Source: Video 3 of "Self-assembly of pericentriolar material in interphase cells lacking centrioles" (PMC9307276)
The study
The authors remove centrioles from human RPE1 cells with the PLK4 inhibitor centrinone B and study how pericentriolar material (PCM), the protein material that normally surrounds centrioles, and microtubules are arranged in interphase. The line used here also lacks AKAP450 (which attaches PCM and microtubules to the Golgi) and CAMSAP2 (which stabilises free microtubule minus ends).

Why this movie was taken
It tests the role of one PCM protein, pericentrin, depleted here by siRNA (label: siPCNT). Green is stably expressed GFP-CDK5RAP2, a PCM protein; red is SiR-tubulin (100 nM, overnight), which labels microtubules. Single merged panel. One cell is imaged every 2 s, for about 4.5 min before 10 µM nocodazole, a microtubule-depolymerising drug, is added; the drug is washed out at about 20 min. The printed clock runs from 00:00 to 42:14, read as min:s from the frame interval (the caption says hr:min:s). Scale bar 5 µm.

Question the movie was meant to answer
Without pericentrin, how are GFP-CDK5RAP2 and the microtubules distributed before nocodazole, during it and after washout?

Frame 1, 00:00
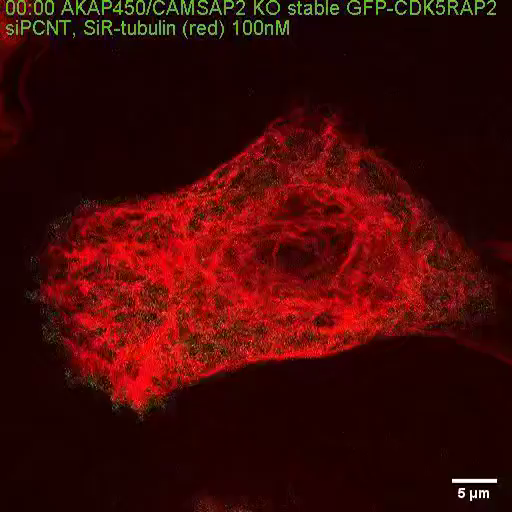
This human RPE1 cell has to organise its interphase microtubules with most of its usual anchors missing. Normally, centrioles gather PCM into a centrosome, where γ-tubulin complexes nucleate microtubules, while AKAP450 tethers PCM and microtubules to the Golgi and CAMSAP2 stabilises free minus ends. Here both proteins are knocked out, and centrioles are presumably removed by centrinone as in the rest of the study. In acentriolar cells of this kind, PCM proteins can still gather, with dynein's help, into a single compact organising centre. Pericentrin is a large scaffold that binds CDK5RAP2 and probably links PCM to dynein, so its depletion tests whether CDK5RAP2 can cluster without it. Nocodazole and its washout will then ask where new microtubules start.

Before the drug, the cell holds a dense but unfocused microtubule network. Microtubules fill the cytoplasm, curve around and across the nucleus and run along the cell margin, with no aster converging on one point. The dense patches beside the nucleus and at one corner look like overlapping or bundled polymer rather than a radial centre. GFP-CDK5RAP2 gives only a faint, grainy cytoplasmic signal without a compact cluster, consistent with dispersed PCM, although compression and the strong tubulin signal could hide small puncta.

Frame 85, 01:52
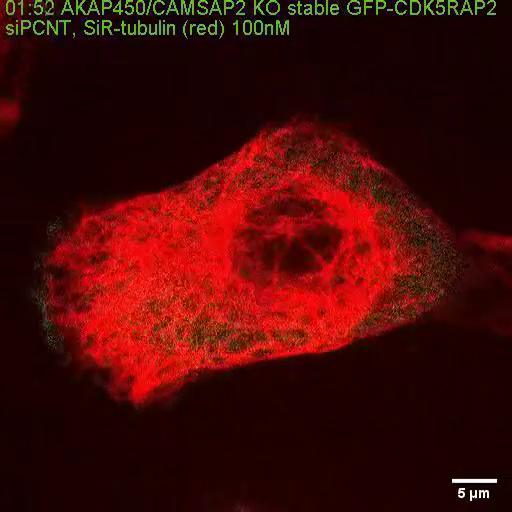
Before nocodazole, the cell is already drawing in its narrow end and upper corner, while its microtubule network stays dense and non-radial. At the narrow end the GFP-filled margin retreats by nearly 2 µm and the dense microtubules behind it by about 4 µm, so polymer leaves the tip faster than cytoplasm does. Both markers withdraw, which makes real retraction likelier than a focus change alone.

SiR-tubulin grows brighter around the nucleus and in the broad lobe, and the microtubules crossing the nuclear region become sharper. A thicker, contracting cell body and a slow rise of the focal plane could both produce this, so it is not good evidence of new polymerisation. The dense band beside the nucleus has no microtubules radiating from it and is more likely overlapping polymer than an organising centre. GFP-CDK5RAP2 remains grainy and diffuse, even at the narrow end where sparser tubulin would hide a cluster less. In the study's companion movie of the same line without pericentrin siRNA, CDK5RAP2 forms a bright cluster that stands out through equally dense microtubules. The difference fits pericentrin being needed to compact PCM, though it compares single cells.

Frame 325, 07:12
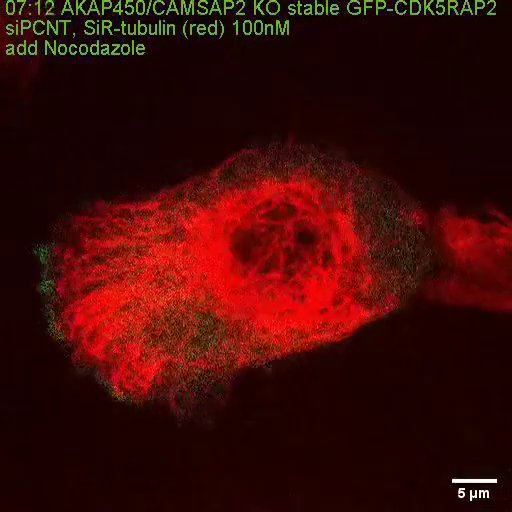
Nocodazole has begun to dismantle the network, but unevenly. The drug binds free tubulin dimers and blocks regrowth, so dynamic microtubules should shrink first. About two and a half minutes after addition, a patch of the lower cytoplasm has cleared and the broad lobe thins into separate, roughly parallel strands, while a dense perinuclear mesh and filaments over the nucleus persist. These survivors are probably longer-lived microtubules; SiR-tubulin, a taxane-based probe, may itself slow their loss.

The narrow end and upper margin have also lost most of their SiR-tubulin, but nearly all of that loss came before the drug. By about 04:20 the GFP-filled margin of the narrow end had drawn in by some 5 µm and its dense microtubules had withdrawn toward the nucleus, and the tubulin there falls little further after addition. That clearing therefore reports a retracting cell end, not nocodazole.

GFP-CDK5RAP2 stays grainy and diffuse where tubulin has cleared, with no compact cluster uncovered. Its faint rim at the broad edge predates the drug. The surviving perinuclear mesh could still hide small puncta.

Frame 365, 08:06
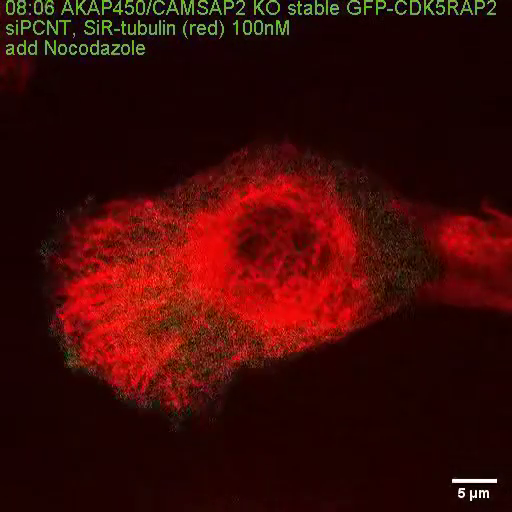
Nocodazole keeps eroding the network, now reaching into the arrays that survived the first loss. About three and a half minutes after addition, the long, parallel microtubules of the broad lobe have become shorter, wavier and patchier, especially in its upper half. The cleared cytoplasm below the nucleus widens, and the band along the adjacent lower margin thins. With drug-bound tubulin unable to sustain regrowth, each microtubule that starts shrinking is probably lost. The perinuclear collar remains dense, and the filaments over the nucleus persist but blur, perhaps partly through a focus change.

The compact tubulin patch at the lower corner loosens into short strands, some reaching into the previously faint lower protrusion. With the drug present, motor-driven sliding or cortical movement is likelier than new growth.

GFP-CDK5RAP2 still forms no visible cluster in the newly cleared cytoplasm, and its faint rim at the broad edge weakens, so that rim was probably not a stable PCM structure.

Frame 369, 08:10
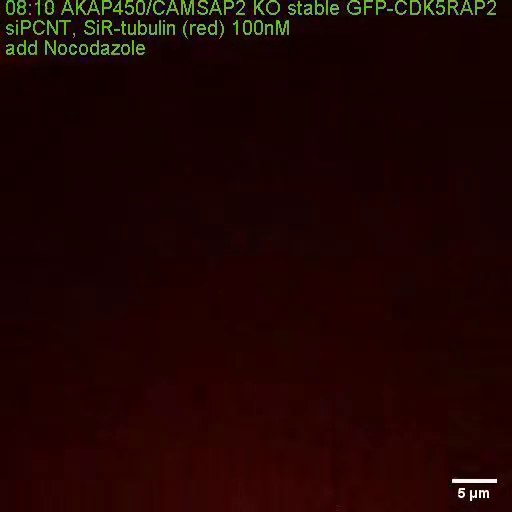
The cell has almost certainly not lost its microtubules here; it has dropped out of the focal plane or field of view. Within four seconds the dense perinuclear collar, the strands of the broad lobe and the grainy GFP-CDK5RAP2 all vanish together, along with the neighbouring cell's signal, leaving only faint haze. Depolymerising microtubules in other cells typically shorten by roughly 10 to 20 µm per minute, so in this time each would lose only about a micrometre, far too little to erase arrays that had survived more than three minutes of nocodazole. Depolymerisation would also not remove GFP-CDK5RAP2 from the cytoplasm.

This moment therefore says nothing about drug sensitivity or PCM clustering. Nocodazole presumably keeps eroding the network unseen, so how much polymer persists can be judged only when the cell comes back into view, by comparison with the partly cleared state just before.

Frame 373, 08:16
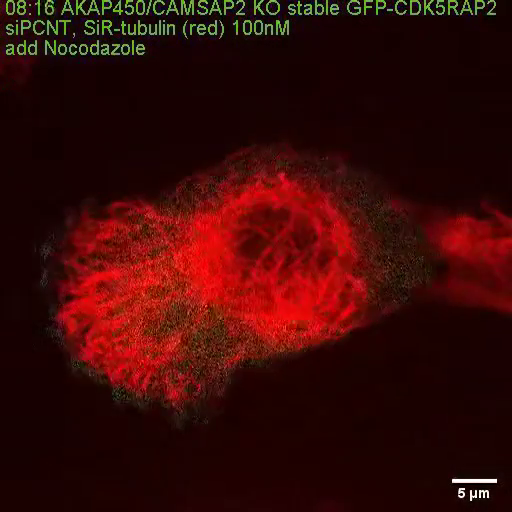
The cell's microtubules survived the dark interval, confirming that focus or position was lost rather than polymer. Six seconds later the perinuclear collar, the wavy strands of the broad lobe and the cleared cytoplasm below the nucleus are all back. A network this extensive could not plausibly regrow in that time, least of all in nocodazole. The filaments crossing the nucleus are distinct again, so their earlier blur was probably largely focus and not disassembly.

GFP-CDK5RAP2 still fills the narrow end and the cleared patch as a fine grain where little tubulin remains, so cytoplasm persists in both. Only the lower patch emptied after the drug, which makes depolymerisation its likely cause; the narrow end had lost most of its polymer beforehand, as the cell drew in. No compact CDK5RAP2 cluster appears in these exposed regions, consistent with PCM staying dispersed without pericentrin, though the bright collar could still mask small puncta.

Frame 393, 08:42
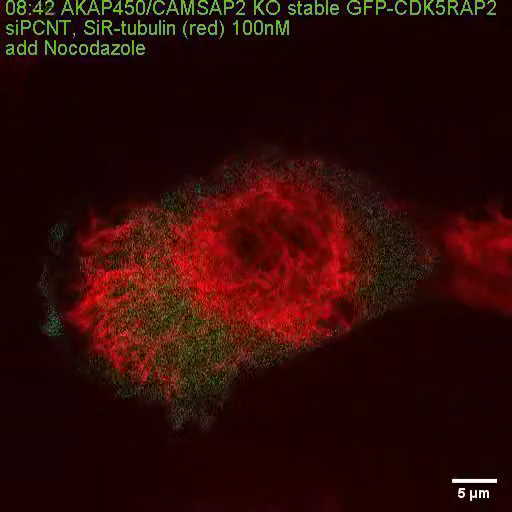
Nocodazole is now hollowing out the cytoplasm between the nucleus and the outer part of the broad lobe, and the cleared zone below the nucleus has spread into it. The short, wavy microtubules left near the lobe's edge are increasingly cut off from the perinuclear collar, which thins into a looser mesh. Plus-end shrinkage from the periphery alone would not readily leave this pattern. Minus-end loss, favoured by the absence of CAMSAP2, or breakage may contribute, but microtubule polarity is not visible here. The neighbouring cell dims too, so part of the overall fading could be shared drug action or a focus change; the widening gap is better evidence of depolymerisation.

The surviving lobe array also draws back slightly from the cell edge, where patches of the GFP-channel rim reappear. They come and go, so edge ruffling or background is likelier than PCM assembly. In the cleared cytoplasm, GFP-CDK5RAP2 is easier to see but still grainy and diffuse, with no obvious compact cluster.

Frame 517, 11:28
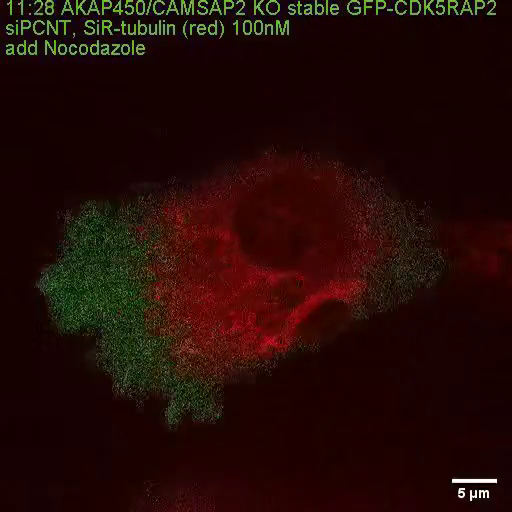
Nocodazole now strips away most of the long-lived microtubules. The isolated lobe array goes first, largely lost within about a minute, then the filaments crossing the nucleus disappear and the perinuclear collar fades more slowly into a haze. That haze is probably short or out-of-focus remnants, since SiR-tubulin fluoresces mainly on polymer. The brightest remainder lies between the nucleus and an enlarging oval void that excludes both markers, perhaps a vacuole or nuclear lobe, where polymer may be crowded or protected.

The cell keeps its broad lobe without microtubules, presumably through actin and adhesions. GFP-CDK5RAP2 fills it as a grainy haze, continuous with the earlier rim, so that rim was probably real cell margin rather than background. Its apparent brightening fits unmasking or a focus or display change better than PCM assembly. Even with tubulin gone, no compact cluster emerges there, strengthening the case for dispersed PCM; the perinuclear region, though dimmer, could still hide small puncta.

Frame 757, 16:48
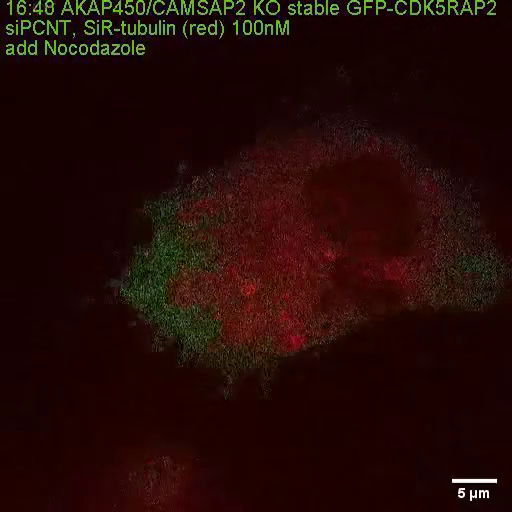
With its microtubules now almost gone, the cell turns contractile and shifts toward its narrow end. The nucleus and narrow end advance steadily by about 7 µm. The broad lobe first loses its lower projections, then holds its outer edge until about 15:00, before pulling in roughly 8 µm in under two minutes and leaving thin, fibre-like tags at the margin. In other cells, depolymerising microtubules release GEF-H1, which activates RhoA and myosin; that could drive this late release of adhesions.

Nocodazole also removes most of the bright SiR-tubulin beside the oval void, which narrows and loses its clear outline, so any protection there was temporary. One small tubulin spot persists beside the nucleus from about 12:00 and travels with it. It carries a faint GFP-CDK5RAP2 focus that recurs in frame after frame, although the dense microtubules seen before the drug gave almost no matching GFP signal, so leakage between the markers is an unlikely source. It may be a small residual PCM cluster holding drug-resistant polymer, or a centriole that escaped removal. Otherwise GFP-CDK5RAP2 remains diffuse, so microtubule loss and contraction have not gathered it into a large compact cluster.

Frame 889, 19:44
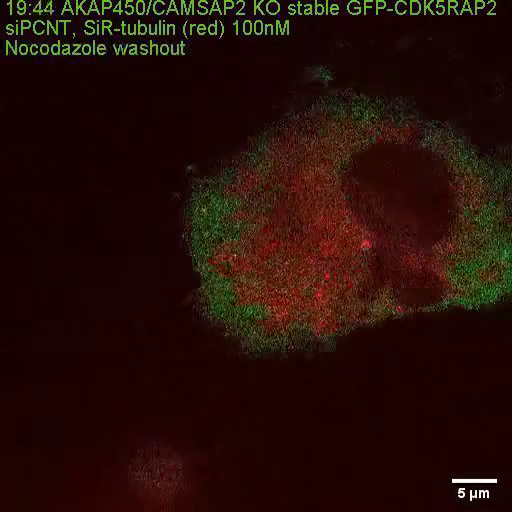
The cell stays contractile until the drug is removed, and no microtubule regrowth is evident yet. The nucleus creeps about 4 to 5 µm further toward the narrow end, while the edge of the former broad lobe pulls in about 7 µm, mostly after 18:16. Its ragged tags largely disappear, leaving a smoother margin. This fits continued actomyosin contraction and adhesion release without microtubules to restrain it.

At washout, near 19:38, SiR-tubulin and GFP-CDK5RAP2 brighten together across the cell in a single step of about five seconds, and the oval void regains a sharp outline. Refocusing or restarted imaging during medium exchange explains this better than simultaneous polymerisation and PCM recruitment; the void's earlier blurring was therefore probably also partly focal. The tubulin spot beside the nucleus persists, and a few smaller ones become distinct, but none shows clear filaments. They could be remnants or early seeds. Even in this sharper view, GFP-CDK5RAP2 remains grainy apart from the faint focus on that spot, so regrowth would begin from largely dispersed PCM.

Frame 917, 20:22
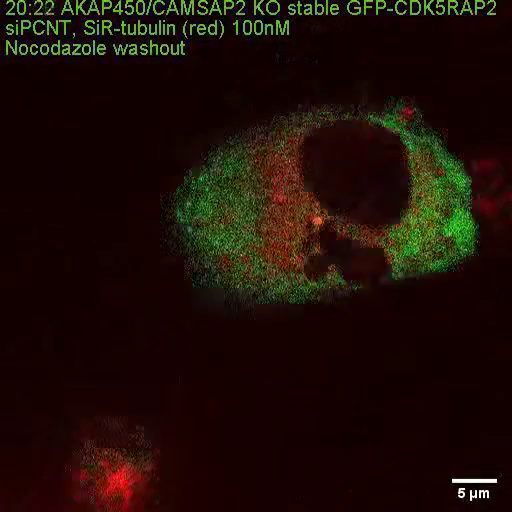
The cell has not visibly rebuilt its network in the first minute or so after washout. Short tubulin-rich spots lie near the nucleus and lower margin, but none grows into a filament or aster. Residual nocodazole must leave the cell before freed tubulin can polymerise, so some lag is expected. The nucleus and a neighbouring cell jump together by about 6 µm, so this is a field shift rather than migration. The abruptly smaller outline and darker nucleus at the end fit a higher focal plane, as does the neighbour's brightening tubulin, which had already come and gone once.

The persistent tubulin spot beside the nucleus still carries GFP-CDK5RAP2, most clearly in the last, highest plane. It could be a small residual PCM cluster or a centriole that escaped removal. A few other small tubulin spots also coincide with GFP peaks in that plane, where the two markers overlap more generally, so this view adds less than the spot's persistence does. Most CDK5RAP2 remains grainy and dispersed, so whether microtubules later grow from this spot is the useful test.

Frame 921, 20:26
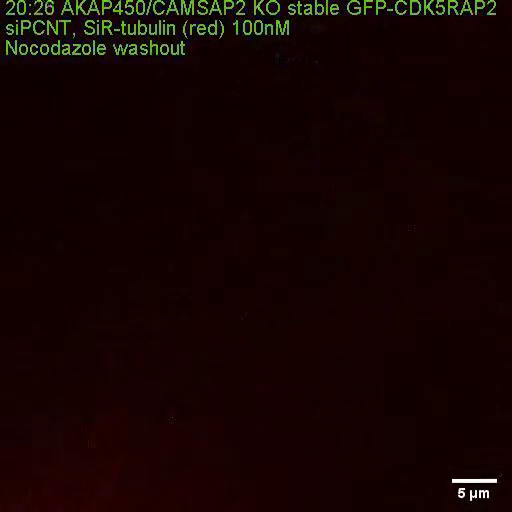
The cell has almost certainly left the focal plane again, and has not lost its contents. Within four seconds of the last view, diffuse GFP-CDK5RAP2, the SiR-tubulin background and the double-labelled spot beside the nucleus all disappear, and the neighbour fades to a faint tubulin haze. No degradation or depolymerisation would remove both markers from two cells so quickly. The contracted cell could have detached during the medium exchange, but the neighbour's simultaneous loss makes a focus shift likelier, and it supports reading the smaller outline just before as the start of that shift.

Meanwhile nocodazole is presumably still diffusing out, freeing tubulin dimers to polymerise, but this dark interval shows neither regrowth nor its absence. Because nucleation could begin unseen, the first clear view may miss the earliest seeds. The useful comparison will be whether any new filaments then radiate from the CDK5RAP2-positive spot or lie scattered through the cytoplasm.

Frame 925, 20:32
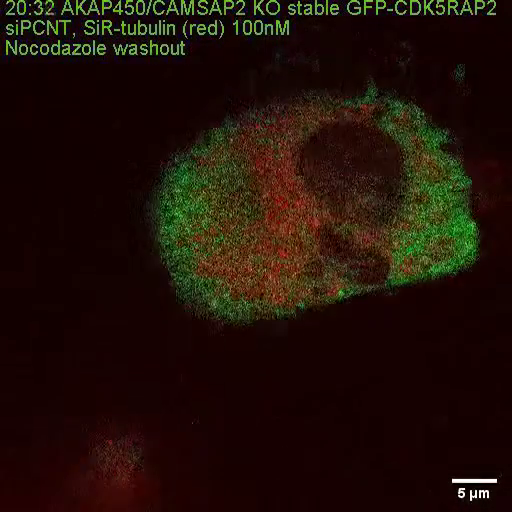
The cell is still attached and has no rebuilt microtubule network about a minute after washout. Its return within six seconds, with a broad outline, rules out the detachment I considered and confirms that the dark interval and the smaller outline before it were focal. SiR-tubulin forms a haze with small spots, strongest in the cytoplasm beside the nucleus, but no filament or aster is resolved. The haze is probably unpolymerised or very short tubulin plus dye background in thicker cytoplasm, while residual nocodazole may still limit growth.

GFP-CDK5RAP2 remains grainy and dispersed, stronger toward both cell ends than beside the nucleus, perhaps because crowded organelles leave it less room there. The long-lived tubulin spot is still beside the nucleus, but in this plane its GFP-CDK5RAP2 hardly rises above the surrounding grain. A small CDK5RAP2-bright point at the lower margin, next to a tubulin spot, could be a PCM remnant or just an edge fold; neither has microtubules radiating from it.

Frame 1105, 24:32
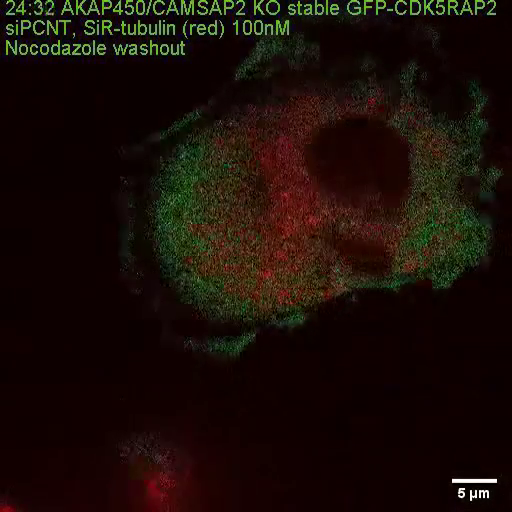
About five minutes after washout, the cell has reversed its contraction and is putting out ruffles, but it still shows no resolved microtubule network. Thin, broken GFP-containing folds appear first beyond the upper margin, then around the narrow end and lower side from about 23:12. By 24:32 they nearly encircle the cell, 3 to 6 µm beyond its body. In fibroblasts, microtubule regrowth after nocodazole washout activates Rac1 and lamellipodial ruffling, so this may be an indirect sign of early polymerisation. The dark gaps are probably thin lamella outside the focal plane; the darker nucleus also suggests focal drift, which may exaggerate the ruffles.

SiR-tubulin remains a perinuclear haze with scattered spots. Brief short streaks near the void and narrow end around 22:34 could be nascent microtubules, but none persists or forms an aster. The SiR signal outside the cell steps down again near 21:00, so medium exchange may still have been under way and drug removal incomplete. GFP-CDK5RAP2 dims in the cell body without clustering. Its bright point at the lower margin disappears by 21:10, so that was probably an edge fold and not PCM.

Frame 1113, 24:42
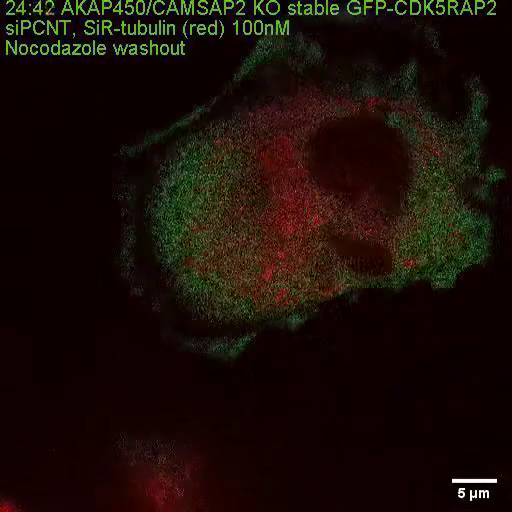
The cell has not visibly regrown its microtubules in these ten seconds. It briefly drops out of focus and returns with the same ruffled outline, tubulin haze and spots, and dispersed GFP-CDK5RAP2. While it dims, the neighbour's tubulin brightens sharply and then fades again. This fits a passing focus shift, probably upward into a taller cell, and confirms that the neighbour's earlier brightening was focal, not polymerisation.

In that other plane, the cell shows a weak tubulin haze and one compact spot beside the nucleus, which lies close to a spot seen after refocusing. It could be the long-lived remnant, but has no visible filaments. CDK5RAP2 is not evident there either, though nearly all GFP is lost in that plane, so this is a weak test of the suspected double-labelled focus. No bright, dense network lies hidden there. The upper ruffle now looks more continuous, but a small difference in focus could explain it.

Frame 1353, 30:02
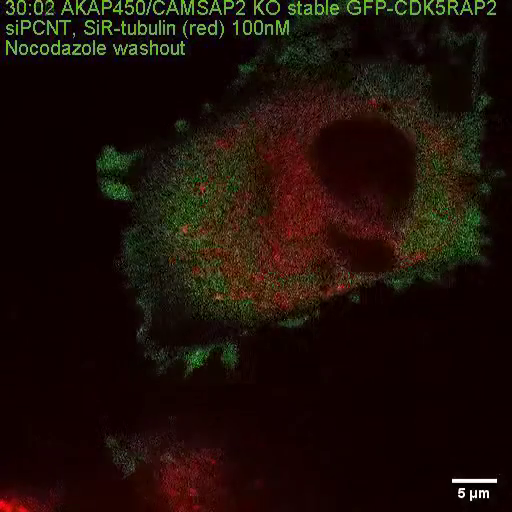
The cell keeps respreading, and about ten minutes after washout it has at most a sparse, uncentred start to its microtubule network. The thin ruffles facing away from the nucleus give way to stubby protrusions, first on the lower side by 26:30, then at the end by 28:16. The dark gap behind them partly fills with GFP-CDK5RAP2 haze, consistent with thin lamella now in the focal plane. A focus shift at 29:10, when the neighbour's tubulin brightens, hides this lamella, so its apparent filling may be exaggerated.

In the cytoplasm at that end, short SiR-tubulin streaks and spots become more distinct, and at least two spots hold position from 28:16 to 30:02. The lower one also carries a compact GFP-CDK5RAP2 punctum, under 1 µm across, that emerges from about 25:20 and sharpens as its tubulin does; the upper one has none, so leakage between markers does not explain it. The lower spot could be a small PCM cluster that nucleates or holds short microtubules, the upper a stable remnant or dye aggregate. Most GFP-CDK5RAP2 stays grainy, so dispersed PCM and the missing AKAP450 and CAMSAP2 probably slow recovery, though residual drug or bleaching may contribute.

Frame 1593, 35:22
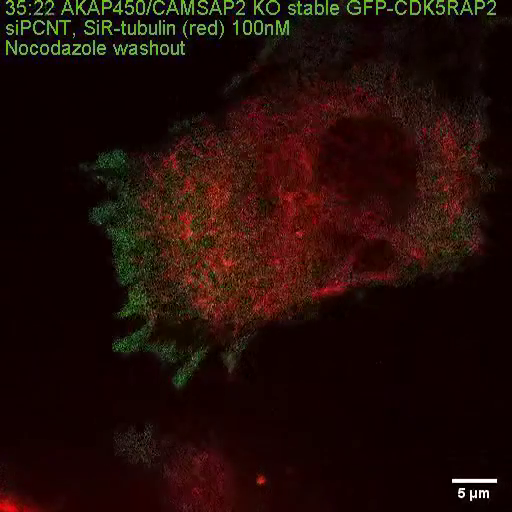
The cell is now rebuilding its microtubules in earnest, about 15 minutes after washout, and from many places at once instead of one centre. Between 30:02 and 32:42 SiR-tubulin shows mainly isolated spots and short streaks. From about 33:36 short, wavy filaments multiply through the broad lobe, then on the far side of the nucleus, while a bundle-like band strengthens along the lower margin. The neighbour's tubulin does not brighten in step, so this is unlikely to be just another focus shift. A change of plane did occur, but near 30:18, when the cell body's GFP dims in one step, about three minutes before the filaments appear.

No aster forms, and the earlier persistent spots do not become dominant centres. The CDK5RAP2-positive spot in the lower lobe briefly looks elongated, as if bearing a short filament, then fades into the grain by about 33:20 as polymer appears all around it. GFP-CDK5RAP2 otherwise remains dispersed, staying prominent in the ruffled edge, ahead of most of the tubulin. Nucleation is therefore probably scattered, on dispersed γ-tubulin complexes or surviving fragments, with the taxane-based dye perhaps helping stabilise new polymer. Recovery is delayed without a compact PCM cluster, but not prevented.

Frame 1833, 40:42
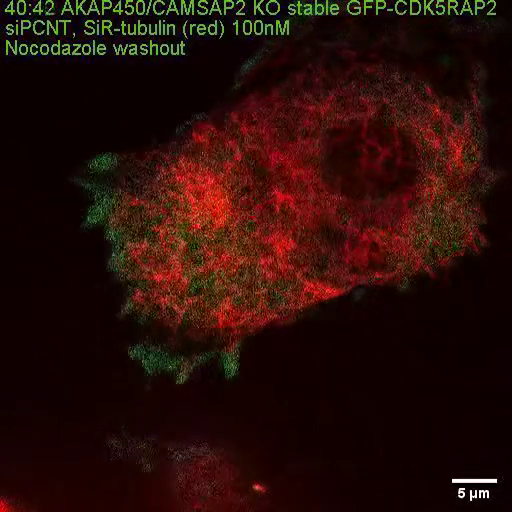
The cell now turns its scattered new microtubules into a dense but still decentralised network, about 20 minutes after washout. Wavy filaments thicken throughout the broad lobe and around the nucleus. Faint filaments over the nucleus are already visible by about 36:00 and become sharper and more branched by 39:00, as others cross the former oval void. A focal shift toward the nuclear surface may help reveal them, but the wider gain in SiR-tubulin, without matching brightening in the neighbour, supports real polymerisation.

From about 38:00, microtubules concentrate in a loose patch, roughly 5 µm across, in the broad lobe, with smaller clumps nearer the nucleus. The patch lacks a resolved aster or a distinct CDK5RAP2 focus, so it is probably overlapping or bundled polymer, though a weak local organising site is possible. Polymer also reaches closer to the ruffled edge, where the GFP-rich rim thins. CDK5RAP2 stays dispersed: regrowing microtubules give dynein tracks again, yet no compact PCM has visibly assembled, as expected if pericentrin is needed to cluster it.

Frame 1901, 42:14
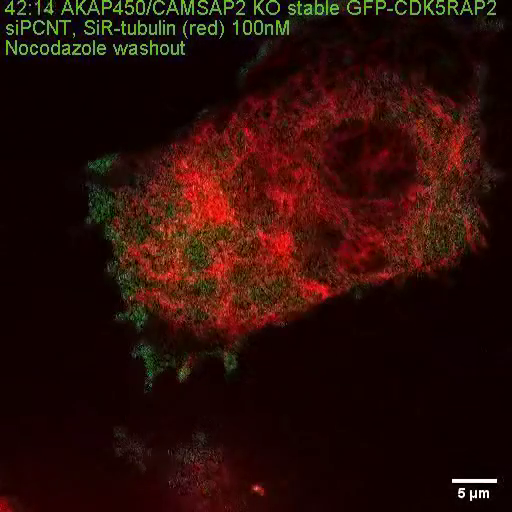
The cell gathers its regrown microtubules more unevenly over these last 90 seconds, still without making a single centre. The loose patch in the broad lobe becomes denser and more sharply bounded, and a clump between it and the former void strengthens to about 3 µm across, mainly from 41:14. Tubulin-poor gaps open between them, suggesting bundling or motor-driven sliding alongside continued growth. Softer filaments over the nucleus point to a slight focus change, which may contribute.

GFP-CDK5RAP2 is most visible in those gaps, as hazy areas about 2 µm wide. No filaments converge on them, so reduced overlap with tubulin explains them better than PCM assembly. Neither tubulin clump has a distinct CDK5RAP2 focus. The lower ruffle meanwhile thins into separate protrusions.

About 22 minutes after washout, this pericentrin-depleted cell has therefore regained a dense, non-radial network broadly like its pre-drug one, with CDK5RAP2 still dispersed. In the study's companion movie of the same line without pericentrin siRNA, CDK5RAP2 forms a bright compact cluster, and even nocodazole only breaks it into distinct puncta. The contrast supports a role for pericentrin in PCM compaction, although it rests on one cell each and that movie has no washout.

